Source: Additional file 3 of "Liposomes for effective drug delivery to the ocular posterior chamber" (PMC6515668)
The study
The authors make liposomes carrying two drugs, berberine hydrochloride and chrysophanol, with or without a coat of the dendrimer PAMAM G3.0, as a possible eye-drop treatment for retinal disease. They test them in cultured cells, rabbits and rats.

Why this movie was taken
It is one of three movies of uptake in cultured human corneal epithelial cells (HCECs), one per formulation: drug suspension, uncoated liposomes and, here, PAMAM-coated liposomes. The two drugs do not fluoresce, so the methods use coumarin as a fluorescent stand-in, loaded in PAMAM-coated liposomes (final coumarin 0.2390 µM). Green is taken to be coumarin fluorescence, overlaid on a grey transmitted-light image; the caption does not state the colours. Single panel, from a live cell imaging analyser (Essen BioScience). Scale bar 300 µm; field 1.70 x 1.27 mm. No clock is printed. The methods mention both imaging within 1 h and a 24 h incubation, so frame interval and start time relative to adding the liposomes are unclear.

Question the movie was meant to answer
Does the green signal in the cells change over time with this formulation, and where is it?

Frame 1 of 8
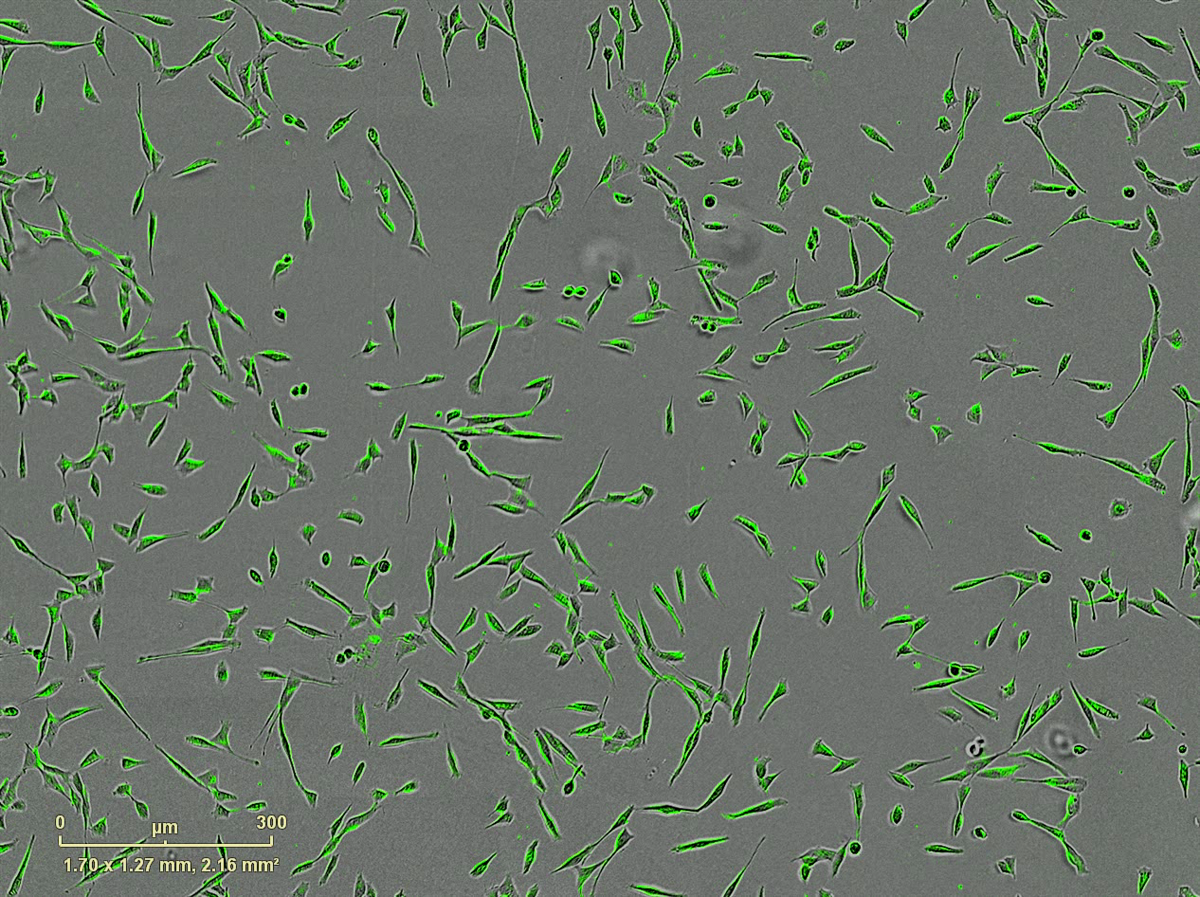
Human corneal epithelial cells form the eye's outer barrier; in the intact cornea they sit in tight-junction-sealed layers, and an eye drop must cross them or pass between them. Here they grow sparsely on plastic, so most of each cell's surface is open to the medium. They are mainly spindle-shaped or stretched into chains with bare substrate between them, a spread, probably migratory form rather than a cobblestone sheet. A few are round, including tight pairs that may be recent daughters, though rounding can also mean loose attachment or stress.

The experiment probes how PAMAM-coated liposomes deliver cargo. Amine-ended PAMAM is positively charged and should bind the negatively charged cell surface, and in other cells such particles usually enter by endocytosis. Coumarin reports the dye rather than the carrier, and being lipophilic it could also leak out and partition directly into membranes.

Nearly every cell already carries coumarin, so association began before this frame or was very fast. The signal fills much of the cell bodies unevenly, with darker patches, and tapers into the processes, while the medium holds only scattered specks, perhaps liposome aggregates or debris. This suggests dye within the cells, but at this magnification surface-bound liposomes cannot be excluded, nor endosomes told from cytoplasm.

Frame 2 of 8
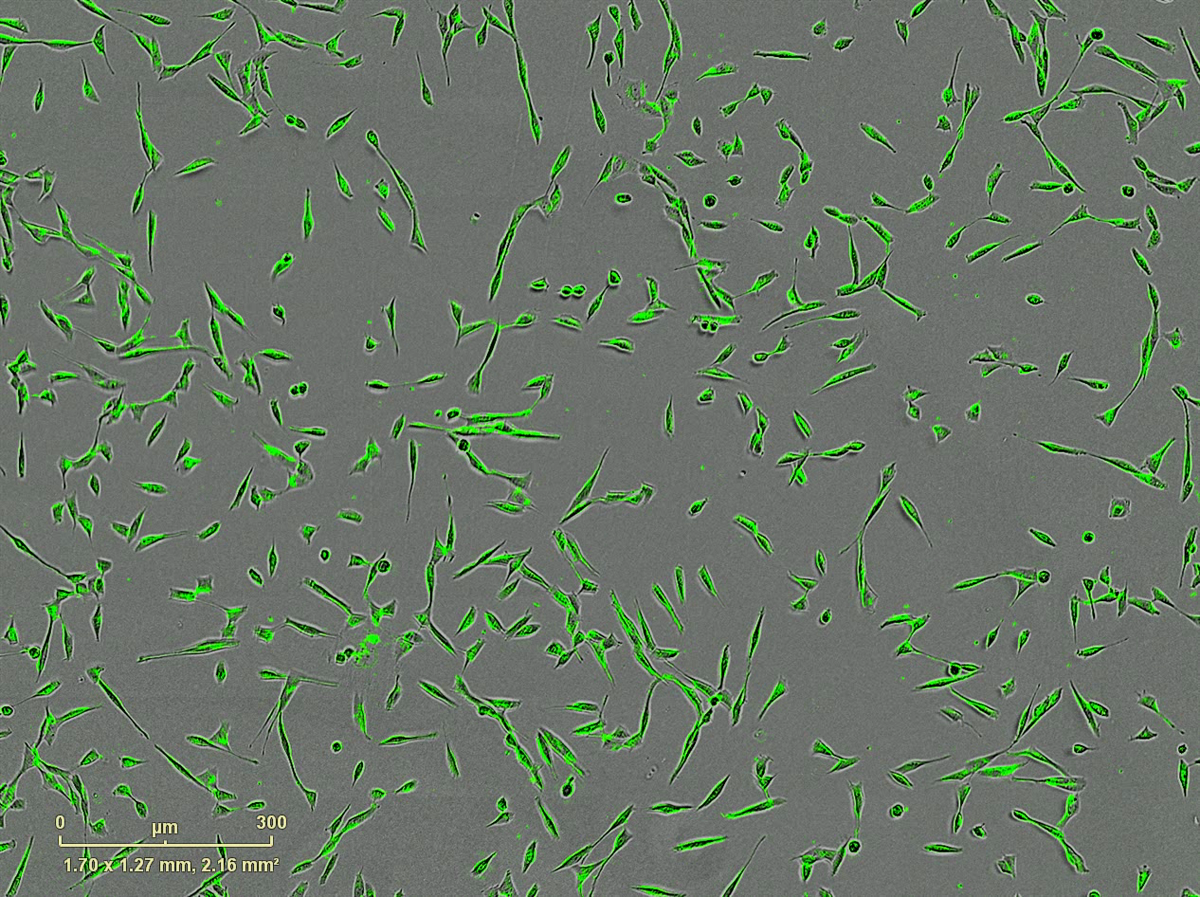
The corneal cells take on more coumarin in this interval, the largest gain yet seen. About nine cells in ten brighten, and the typical cell gains close to a fifth of its signal. Faint, thinly spread cells and bright spindle cells gain by a similar proportion, so the extra dye is not confined to one cell type. The medium between cells does not brighten, and shapes change only slightly, so thickening of the cells is unlikely to explain most of the rise. Continued uptake of liposomes or transfer of released dye into membranes would both do this. A small focus or display change could still contribute.

Coumarin stays over the cell bodies, with the darker patches still present, so there is no sign of large-scale dye loss or relocation. The diffuse bright patch beside dark round cells brightens too; it may be a damaged cell or a trapped aggregate.

Most cells hold their position, with only slight shifts and reshaping of edges, which suggests a short interval relative to their migration. A few have shortened or rounded, but no widespread rounding or detachment appears, so no acute toxicity is evident.

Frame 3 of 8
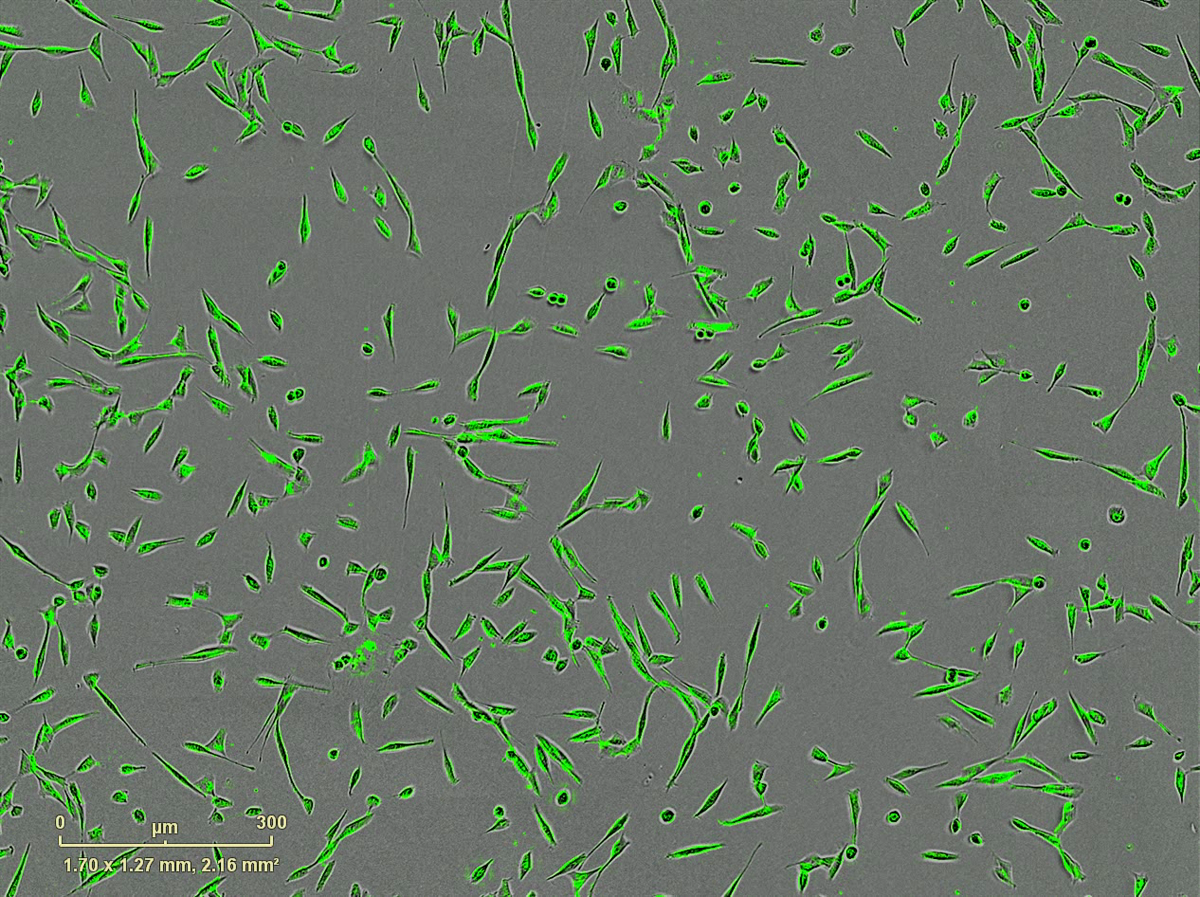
The corneal cells keep cycling while carrying coumarin. Near the field's right edge, a labelled cell that was round in both earlier frames has become a tight pair of smaller round cells, most likely a division. A second such pair has appeared in the branched cell cluster above centre, though its parent is unclear. Elsewhere a few spread cells have rounded up, including two neighbours beside the lower chain; this could be entry into mitosis or loosening attachment. Both new daughters of the right-edge pair are labelled, as expected if dye inside or on the parent is shared between them.

In HeLa cells mitosis takes about 50 minutes (PMC3180452), and this parent stayed round across one whole interval, so the interval is probably well under an hour if these cells are similar. The older pairs remain round and unspread, which fits.

Coumarin still rises, by about a tenth in the typical cell and visibly in about three-quarters of them. That is roughly half the previous proportional gain, so net uptake continues but is slowing. The medium remains dark between the cells.

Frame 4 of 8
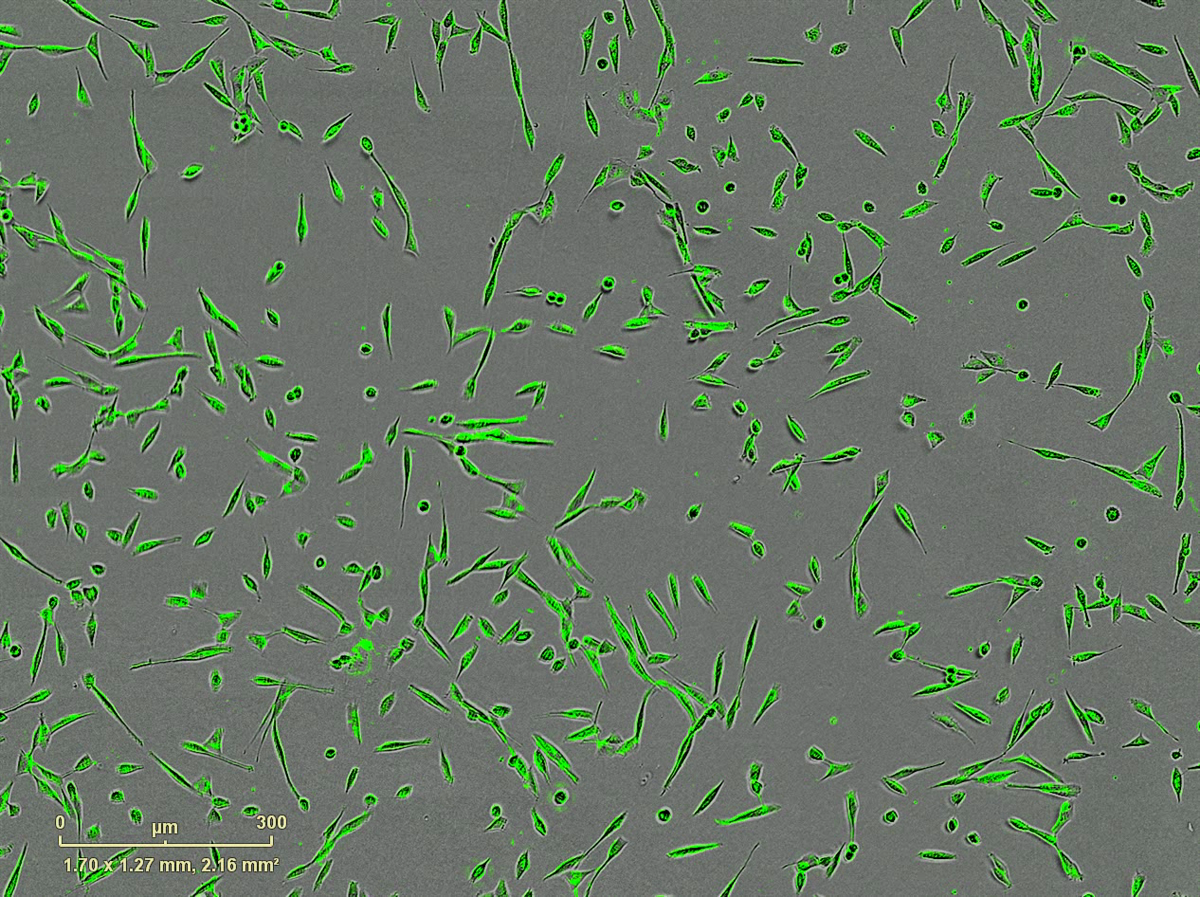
The corneal cells divide in several places while others loosen their contacts, and coumarin stays with them. At least three more labelled cells that had been round become tight pairs: one at the end of a spindle cell in the upper right, one wedged between spindle cells in the lower right, and one near the bottom right. These are most likely divisions; the wedged cell was already elongated in the last frame.

Above the diffuse bright patch, two cells joined by a stretched process have parted: the upper one has shortened, and the lower pair reaches a thin process back into the gap, as expected from normal adhesion turnover. In the left half of the culture, a labelled spindle cell has drawn in its ends and become round. Three small round cells have also appeared in the upper-left cluster, where a flattened cell lay; rounding, division or the arrival of loose cells could each explain them.

The two rounded neighbours beside the lower chain have not divided. The right-edge pair remains round and labelled. A new round cell on previously bare substrate probably drifted in.

Coumarin still fills the cell bodies, and the typical cell changes by only about one per cent. This favours a plateau in net uptake, although display saturation could hide a further increase in the brightest cells.

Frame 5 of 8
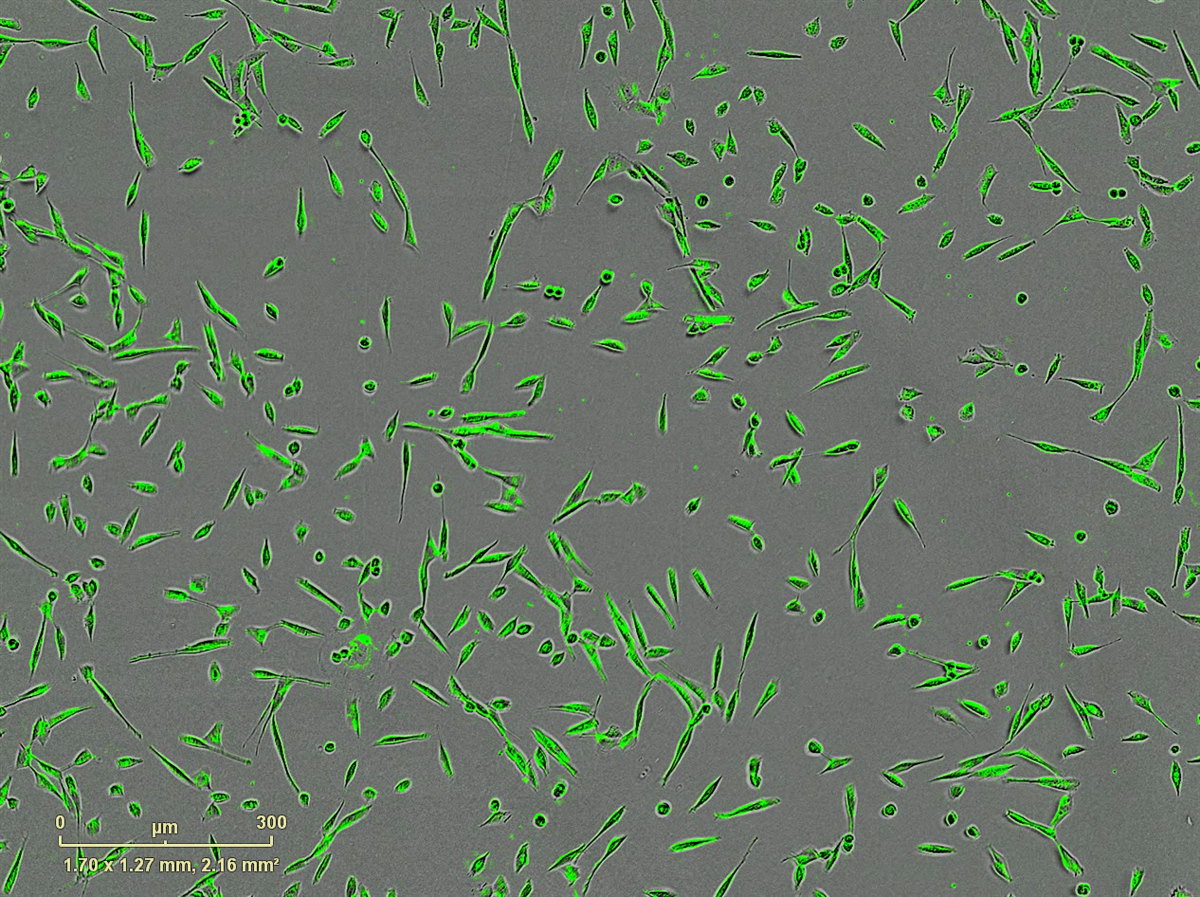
The corneal cells divide again in several places and keep their coumarin. Just above the diffuse bright patch, a round cell that had stretched in the last frame is now two small stacked round cells, most likely a division. Two more round cells on the right of the culture do the same: one at the end of a short spindle cell near the right-edge pair, the other at the tip of a branched group of spindle cells. Each had been round in every earlier frame, as expected of cells held in mitosis, and the resulting pairs are labelled. The two rounded neighbours beside the lower chain still have not divided, so they remain weak candidates for mitosis.

Near the centre-left, a round cell has shifted by roughly 35 µm, nearly two cell diameters, and now sits at the tip of a spindle cell's thin upward process. Contact with that process may have captured it, but a loosely attached cell could also have drifted there. Close to the patch, one spindle cell has separated from a small rounded cell it had touched, consistent with continued adhesion turnover.

Coumarin still fills the cell bodies unevenly, without a convincing gain, loss or redistribution. The plateau therefore persists, while most cells stay attached, with no sign of acute widespread toxicity.

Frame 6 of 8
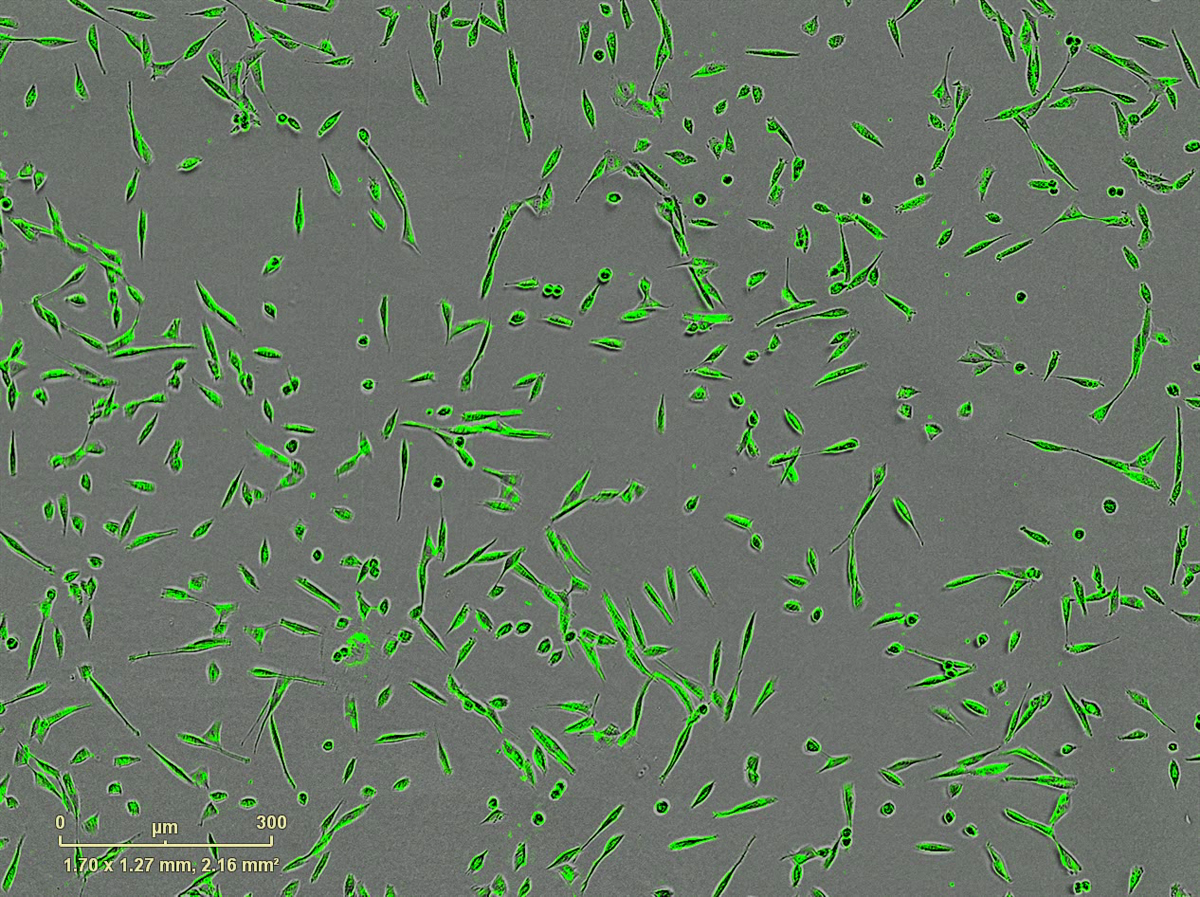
The corneal cells go on making and breaking contacts, and the products of earlier divisions begin to settle, while their coumarin load stays nearly constant. The flattened cell at the end of the centre-left chain has lost its thin bridge to the spindle cell above, leaving a retracted tip, as expected when an adhesion gives way and the process recoils. Another cell reaches out: in the branched central chain, a thin process now joins a small cell below that had been separate.

Beyond the end of the lower chain, a round labelled cell that was furrowed in the last frame is now a clear stacked pair, most likely completing division. In the branched cluster above centre, the pair that appeared in frame 3 is flattening against its neighbouring spindle cell, and one cell of an older round pair in the left half has put out a thin process. Both look like respreading after division.

The round cell held at the spindle's tip has moved slightly farther out. They seem tethered, although nothing shows that the spindle is pulling it in. Nearby, a tapered cell has rounded and separated from its neighbour, through loosened adhesion or possibly mitotic entry.

Coumarin remains in the cell bodies with no clear redistribution, so the plateau holds.

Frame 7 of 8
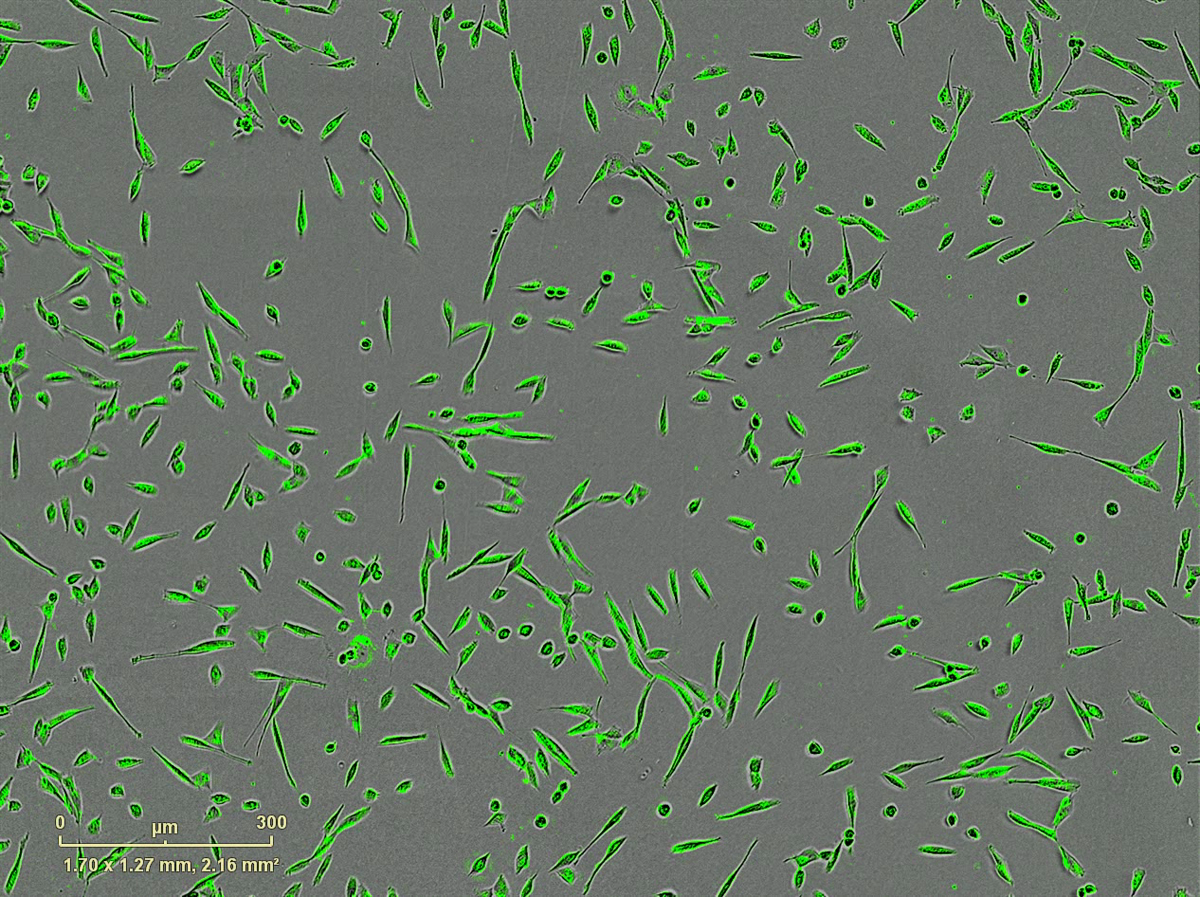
One more corneal cell divides in this interval, while most others change little and hold their coumarin. In the upper part of the culture, right of centre, a labelled cell that had stayed round in all six earlier frames is now two smaller, touching lobes, most likely a division. Beside it, another cell has rounded out of a chain of spindle cells.

To the right of the lower chain, one short cell that was elongated has rounded beside its neighbour, either by letting go of the substrate or on entering mitosis. The opposite also occurs: in the left part of the culture, the two cells of a pair that was round in frame 1 now draw out tapered ends, probably daughters respreading. Just right of the bright patch, a cell now shows a thin, ragged margin, perhaps a new protrusion. The round cell above the spindle's tip keeps its distance and its thread, so it seems held rather than pulled in or drifting away.

The right-edge pair is still round and unspread. Coumarin still fills the cell bodies, and the typical cell's signal does not change. The whole field shifts slightly together, by about 5 µm, so that movement is not migration.

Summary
The HCECs grow sparsely, so most of their surface is open to the PAMAM-coated liposomes. The cationic coat probably binds the anionic cell surface and promotes endocytosis, but free coumarin could also partition into membranes.

Nearly all cells carry coumarin in frame 1, so the movie misses the onset of uptake. It does catch its later part: the typical cell gains about 19% by frame 2 and another 11% by frame 3, faint and bright cells alike. From frame 3 to frame 7 it changes by at most 1-2% per interval, which suggests that uptake and loss nearly balance or that the display is near saturation in the brightest cells.

Meanwhile the cells shorten, mainly by frame 5: median length-to-width falls from about 2.6 to 2.2. Several chains separate, but most cells remain in place, so this is partial retraction rather than mass detachment. About nine tracked round cells split into labelled pairs (frames 3-7), most likely divisions. Some parents stay round for four to six frames; as HeLa mitosis lasts about 50 minutes (PMC3180452), the movie probably spans on the order of an hour, but no clock confirms this.

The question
Yes, the signal changes. Mean coumarin over the cells rises by roughly half between frames 1 and 7, nearly all of it by frame 3. It lies over the cell bodies and processes, unevenly, with darker patches, while the medium holds only specks. Cell thickening is not the main cause, because cells go on rounding after the signal levels off.

This fits rapid uptake and retention, but does not prove entry: surface-bound liposomes, endosomes and cytoplasmic dye cannot be told apart at this scale. In other particles coumarin 6 leaks quickly into liposomes and albumin, and in rat retina it spread without its carrier (PMC8399891).

The other two movies also rise and level off. If display settings match, uncoated liposomes run only about 10% below coated ones, while the drug suspension starts near half the coated level and reaches about 80% of it. With one field each and no confirmed settings, this suggests liposomes speed early labelling but does not establish a benefit of the PAMAM coat.

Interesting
1. HCECs shorten and round in all three movies, not only with PAMAM: the proportion of compact, nearly round cells rises from about 9-12% to 18-22%. A shared cause such as medium change, cooling, the dye, the drugs or illumination is therefore more likely than the coat. Confidence in the trend is high, in its cause low. Untreated cells and empty liposomes, with a viability dye, would separate these.

2. Daughter pairs respread at different speeds. The right-edge pair and one pair from frame 1 remain round in frame 7, but two other frame 1 pairs and the branched-cluster pair of frame 3 flatten or taper by then. Respreading is therefore possible in these cells, and the movie may simply be too short for the rest. Confidence is moderate. Timed imaging with a nuclear marker and adhesion staining would tell.

3. A ragged, diffuse coumarin-rich patch in the lower left persists and nearly doubles in signal from frame 1 to frame 7, mostly by frame 3, filling in as an arc. It may be a dying cell with permeable membranes, or liposomes aggregated on debris. Confidence in its gain is high, in its identity low. Propidium iodide and a separately labelled liposome lipid, at higher magnification, would distinguish these and show whether dye and carrier travel together.

